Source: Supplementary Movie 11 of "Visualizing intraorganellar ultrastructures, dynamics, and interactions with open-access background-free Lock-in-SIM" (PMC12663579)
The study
The authors present Lock-in-SIM, a reconstruction method for two-dimensional structured illumination microscopy that removes out-of-focus background, and use it to film fine organelle structures in living cells.

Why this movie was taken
It applies the method to the endoplasmic reticulum (ER) and lysosomes filmed together in a living cell. According to the methods, two-colour ER-lysosome cells were U2OS (human osteosarcoma) expressing Sec61β-SNAP (ER, dye DY549) and Rab7-Halo (lysosomes, dye AF488). No drug treatment is described. Magenta is ER and green is lysosomes, as labelled in the frames. The first and last frames show a single panel with the same part of a cell; whether enlarged views appear in between is not stated. A yellow arrow in the first frame marks a region at the top of the cell labelled as ER matrix (densely packed ER). The printed clock runs from 0.00 to 329.15 s; the frame interval is not given for this movie. Scale bar 2 µm.

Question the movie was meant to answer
How do the ER and the lysosomes move and change shape over time, and how do they behave where they meet?

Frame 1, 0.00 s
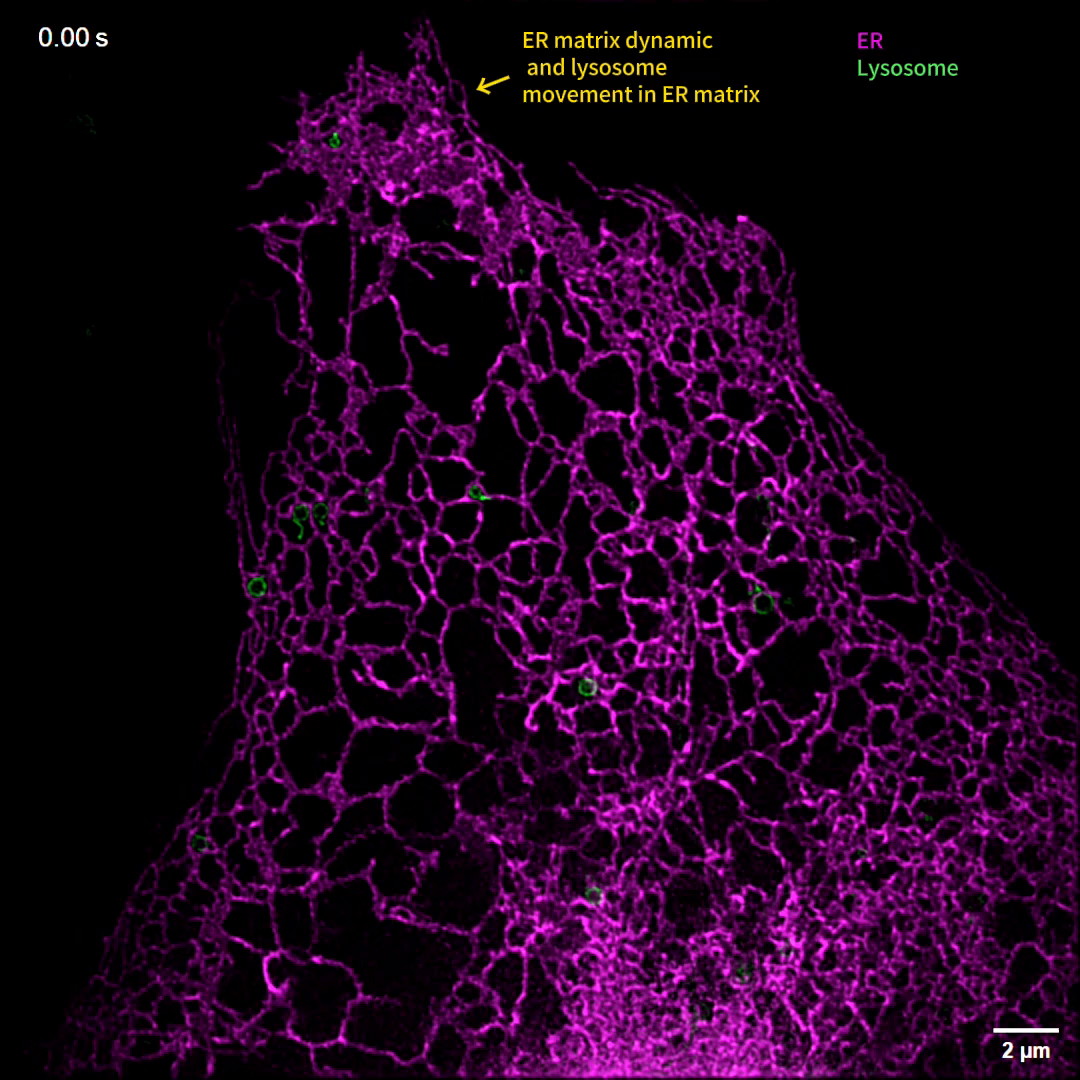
The ER in this U2OS cell is one continuous membrane system, marked by Sec61β-SNAP, a translocon subunit present in both tubules and sheets. In other cells, reticulons and REEPs curve its tubules and atlastin fuses them at three-way junctions, while microtubule motors and growing plus ends pull out new ones. Rab7-Halo marks the cytosolic face of late endosomes and lysosomes, which kinesin and dynein carry along the same microtubules. ER proteins such as VAPs tether these organelles, so a moving lysosome can tow an ER tubule, and ER contacts can influence where a lysosome stops or divides. The movie asks how the two reshape each other.

At the start, the ER spans most of the peripheral cytoplasm as polygons of tubules, tightening into dense membrane deeper in the cell, probably toward the nucleus, and into a finely perforated matrix at the protruding tip. Tubules with free ends reach into a large gap behind the tip, perhaps growing or retracting. The few lysosomes are resolved as rings roughly half a micrometre across, as expected for a limiting-membrane label. Several touch ER tubules, one sits within the tip matrix, and some carry thin Rab7-positive tails, possibly tubules being drawn out. Overlap alone does not prove tethering; shared movement would be stronger evidence.

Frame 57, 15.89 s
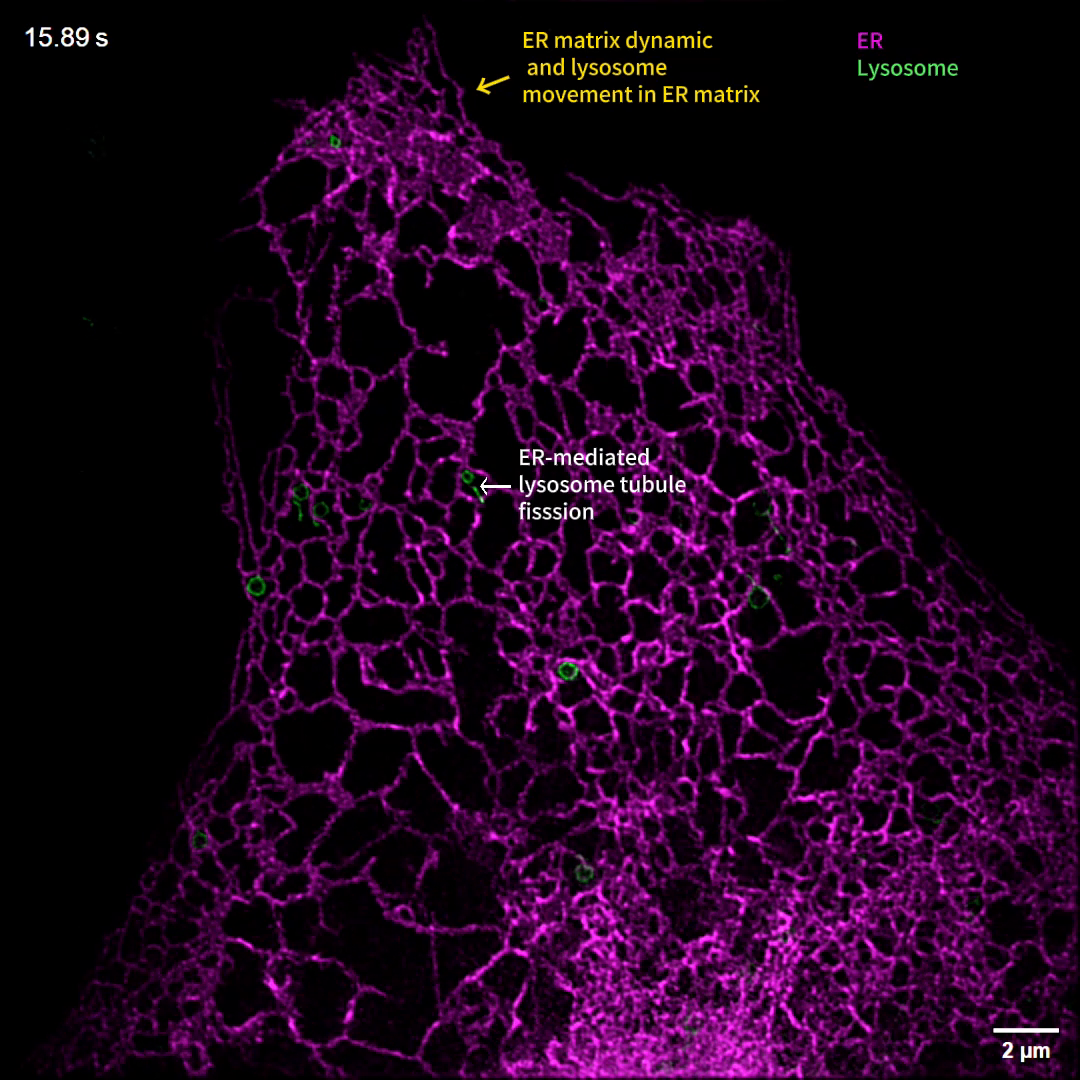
The lysosome in the mid-periphery draws out a membrane tubule and then appears to divide. Its body shifts about half a micrometre toward the tip of the cell while the far end of its Rab7-positive tail stays at an ER tubule, so the short tail becomes a clear stalk by about 11 s. By 15.9 s a narrow dark gap separates the ring from a streak about half a micrometre long. One end is probably pulled by a motor while the other is held by a microtubule or ER contact. The authors label this ER-mediated tubule fission, and in MRC5 cells most endosomal tubules break where they cross ER [PMC5412567]. Here the visible ER lies at the streak's far end rather than clearly across the gap, so its role in cutting is not shown.

The ER remodels within seconds. At the tip, part of the matrix loosens into open polygons while dense, perforated patches persist, suggesting that tubules and matrix interconvert. One blunt ER stub in the large gap hardly moves, so it was neither growing nor retracting appreciably. The matrix lysosome stays nearly in place, perhaps confined or tethered, whereas a central lysosome moves about 0.7 µm and remains beside ER.

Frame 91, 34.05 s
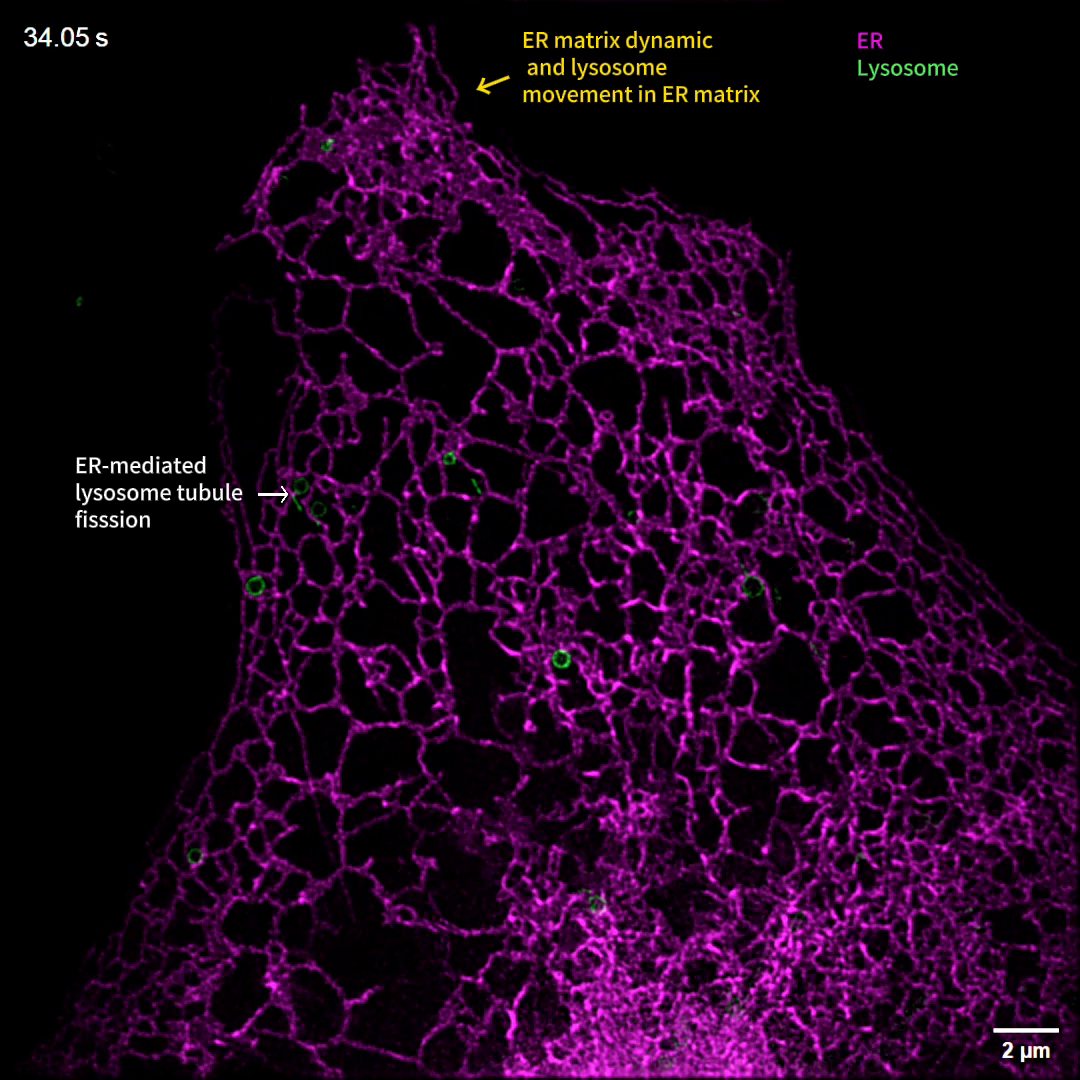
The mid-periphery lysosome now leaves its shed tubule behind, which confirms that the narrow gap seen at about 16 s was a separation. The body moves about 0.8 µm further toward the tip, over half of that between 23 and 25 s, while the Rab7-positive fragment keeps its length and stays beside an ER tubule. Motor pull against an anchored far end would have stretched the stalk; in other cells, spastin and the ESCRT protein IST1 at ER contacts help such tubules divide [PMC5412567]. The fragment's position fits ER involvement but does not prove causation, and a thread too thin or dim to detect could remain. The authors now point to a second tailed lysosome near the cell edge, with no clear break yet.

The ER subdivides its large gap in steps. By about 20–27 s the strands carrying the blunt stub have slid, leaving its knob as the corner between two tubules. A tubule with one free end then appears at the gap's rim at 31.8 s and spans to the upper strand, about 3 µm, by 34 s, probably through extension or peeling from the rim followed by fusion. One dense matrix patch opens into a polygon, further supporting interconversion, while the matrix lysosome shifts only about 0.25 µm.

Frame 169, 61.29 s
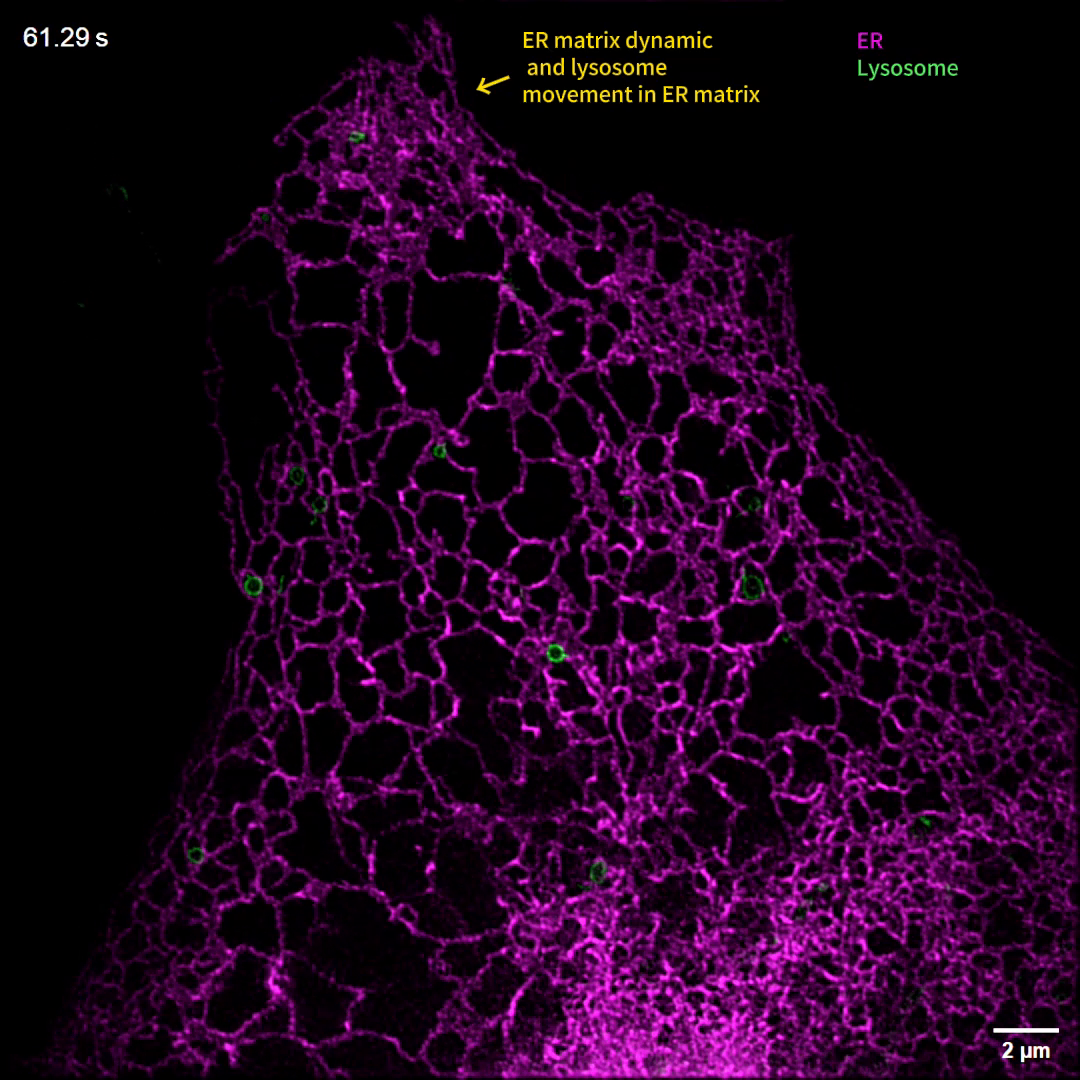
The second tailed lysosome, near the cell edge, also sheds its tubule. The tail breaks up at about 43 s, and by 45.4 s a Rab7-positive rod of similar length, about 0.6 µm, lies over 2 µm behind the body; it travels on along the ER to the large edge ring by 48 s and stays there. This is fission followed by transport rather than retraction. The earlier fission product stays beside ER through about 48 s, then a faint streak appears past its parent at 50–52 s, so the fragment probably moved on by motor. The parent body stays at an ER junction.

The lysosome in the tip matrix breaks out of its near-standstill: it stays put until about 59 s, then jumps roughly 1.1 µm within the matrix by 61 s. The dense ER therefore does not hold it permanently; a motor may have engaged, or remodelling ER may have released or dragged it. A ring at the dense deep ER reverses, moving deeper until about 50 s and then about 1.5 µm back outward by 59 s, as opposing motors could do.

The ER's spanning tubule does not detach: by 48 s it has slid sideways to become the gap's border, leaving a polygon over 2 µm wide. The blunt ER knob beside it stays nearly fixed.

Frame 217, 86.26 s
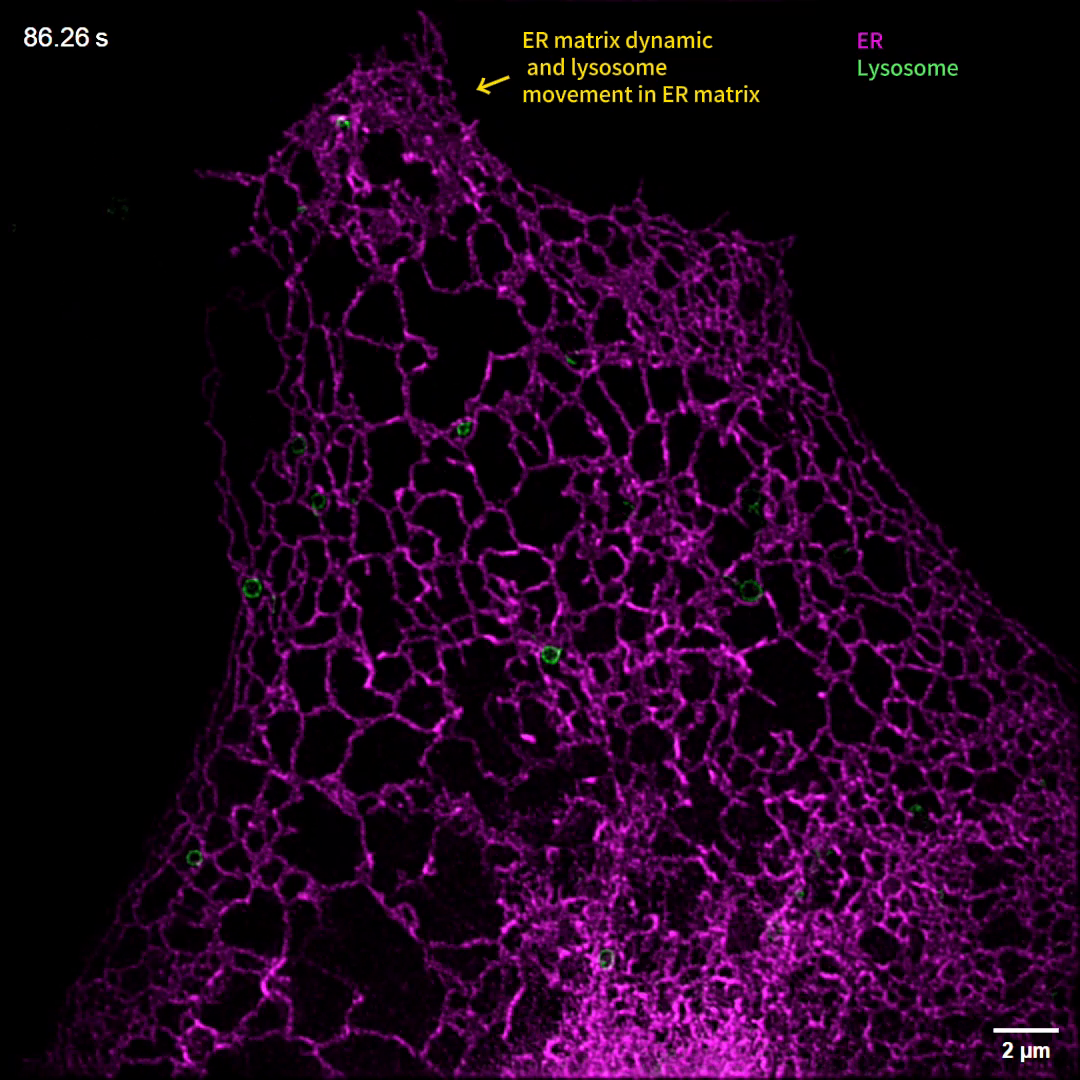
Lysosomes beside ER are behaving in distinct ways: some stay put, one creeps and one runs. A ring near the dense deep ER stays in place until about 64 s, then travels roughly 2 µm deeper by 73 s and slows, undoing its outward move of the previous seconds. If that is the nuclear side, dynein on microtubules is the likely driver. The mid-periphery lysosome creeps about 1 µm while staying against the ER rim of the gap. Such prolonged association favours a contact, though both could simply follow the same microtubule. The matrix lysosome advances another 0.6 µm, mostly by 77 s.

Around it, the matrix opens into polygons over 1 µm wide while a compact, perforated patch persists beside them, so membrane may be redistributing locally rather than being lost. An ER tubule nearly 2 µm long also extends outward from the tip by about 77 s, probably along a microtubule. In the gap, the long-fixed blunt stub becomes part of a small loop by 86 s, probably by fusing with a neighbouring tubule.

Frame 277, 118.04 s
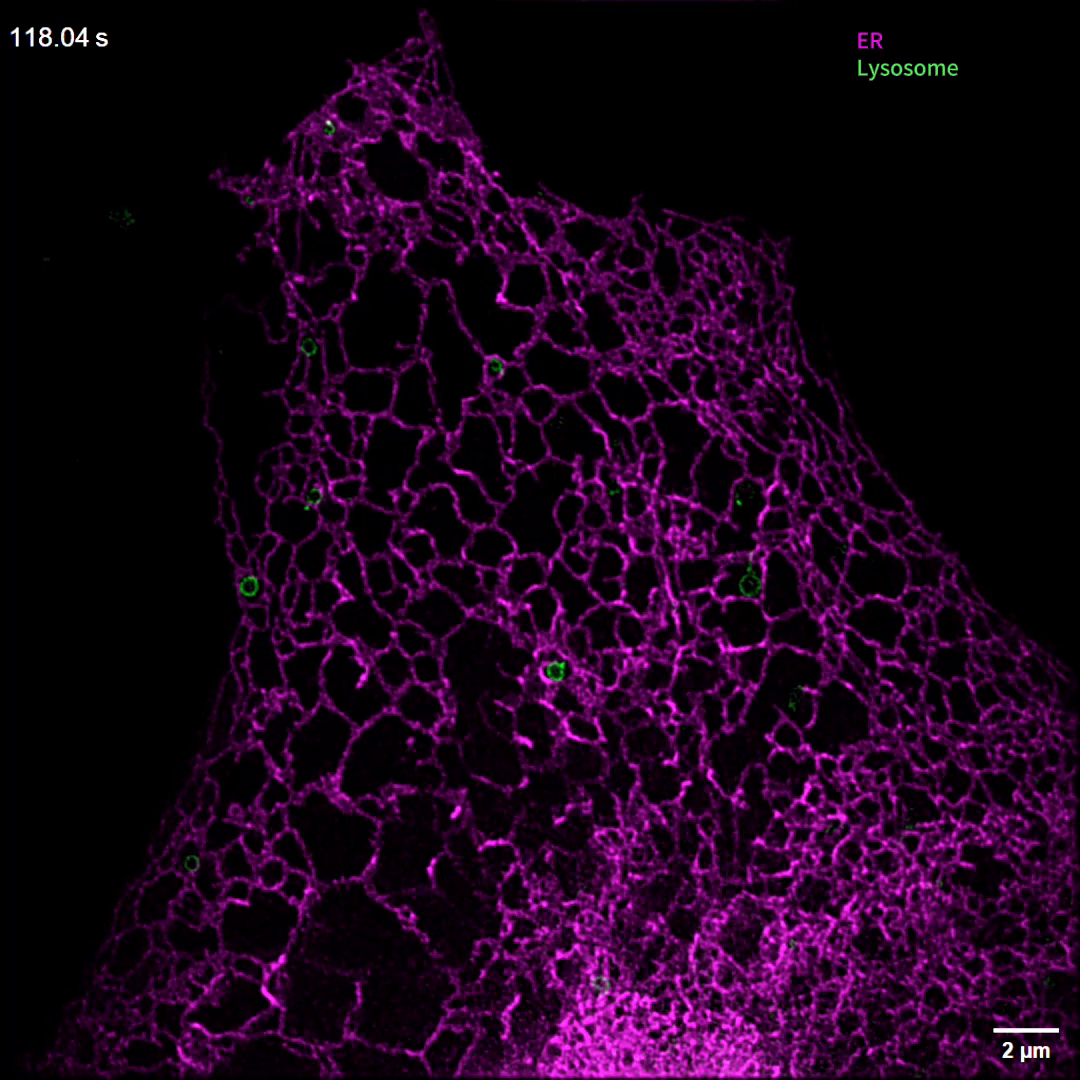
A lysosome runs along existing ER and stops, and a new ER tubule then grows to meet it. The mid-periphery lysosome covers about 1.7 µm toward the tip, mostly between 91 and 95 s, then nearly halts, soon ringed by a small ER loop. At about 100 s a tubule with a free end reaches into the gap from its tipward rim, and by 102 s it is joined to that loop, roughly 3 µm long, and persists to 118 s. The lysosome is halted meanwhile, so this is ER extension followed by attachment, probably fusion, rather than towing. A second tubule with a free end crosses the gap at 109–111 s. The lasting pairing favours a contact without proving a tether.

Near the cell edge, one lysosome waits until about 102 s, then accelerates roughly 3 µm tipward while a ring just behind it stays put. A dim Rab7-positive body beyond the gap meanwhile stretches into a short rod and moves about 3 µm the opposite way from about 95 s. Opposite runs point to individual motor engagement, kinesin and dynein respectively if plus ends face the tip, rather than bulk flow.

The stub's loop was temporary, reopening into a hook by about 95–102 s. Matrix in and beside the tip loosens further, yet the lysosome there shifts only about 0.4 µm, so open space alone does not set its mobility.

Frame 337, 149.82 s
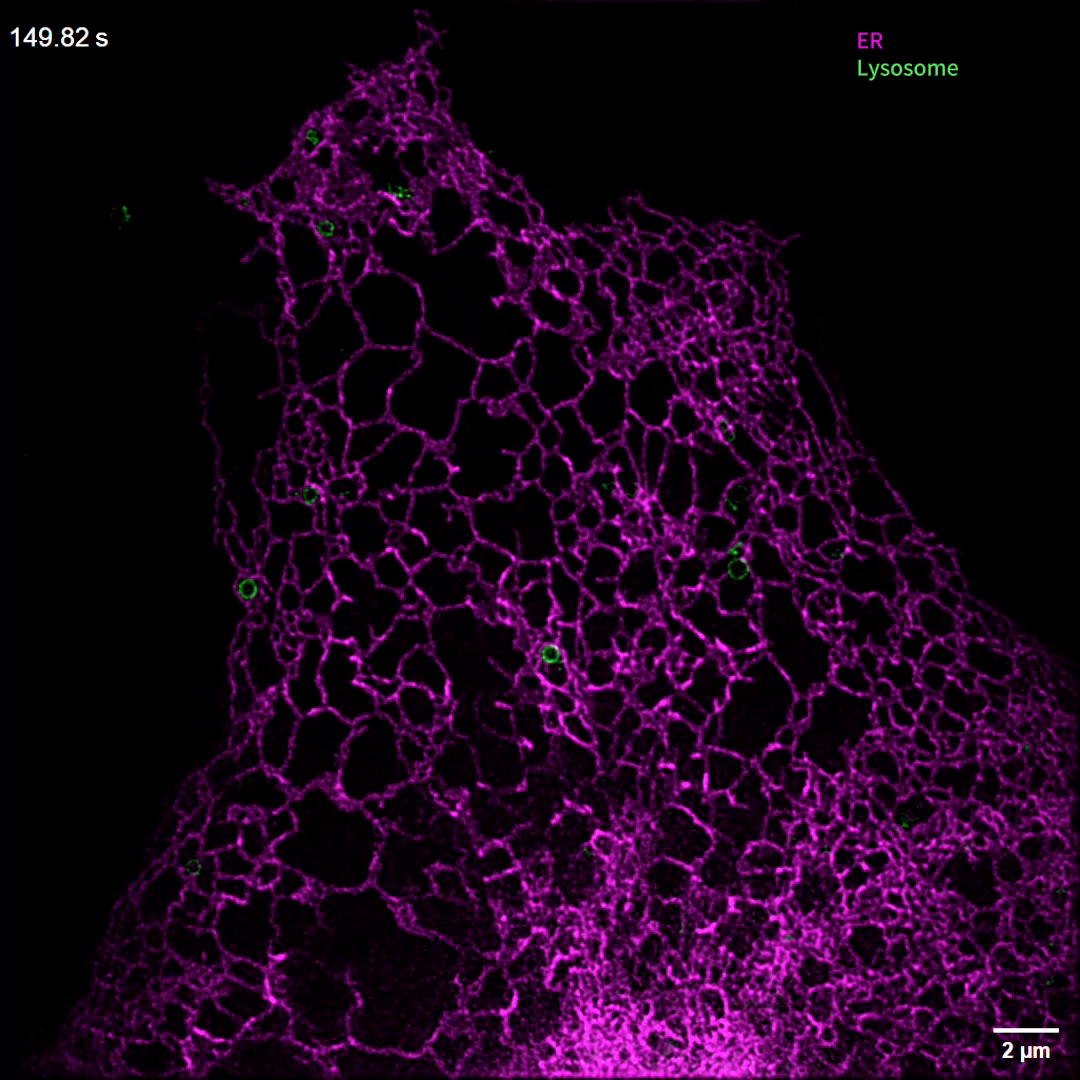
The mid-periphery lysosome uses the ER-lined path that met it earlier, and ER trails it for part of the way. It leaves its ER loop and runs about 6 µm to the tip matrix by 134 s, averaging nearly 0.4 µm/s, then mostly lingers there until about 141 s. At about 123 s it lies on the gap-spanning tubule, so lysosome and ER probably share a microtubule, with kinesin pulling if plus ends face the tip. At 123–125 s a second ER strand runs alongside that tubule from the junction it left to the lysosome, over 2 µm long, and by 127–129 s the pair has largely merged into one. The lysosome may thus have towed an ER tubule briefly before letting go; splitting of a double strand is an alternative. Its earlier contact was in any case a releasable pause.

The edge lysosome approaches the tip in steps: about 1 µm by 123 s, little until 138 s, then nearly 2 µm by 143 s. Rings farther back stay put, again arguing against bulk flow.

After the runner passes, tall, narrow ER polygons round out as junctions slide and tubules curve, perhaps because tension relaxes or anchors release. In the tip, the widest opening shrinks while another opens just behind it, so matrix loosening is local and partly reversible.

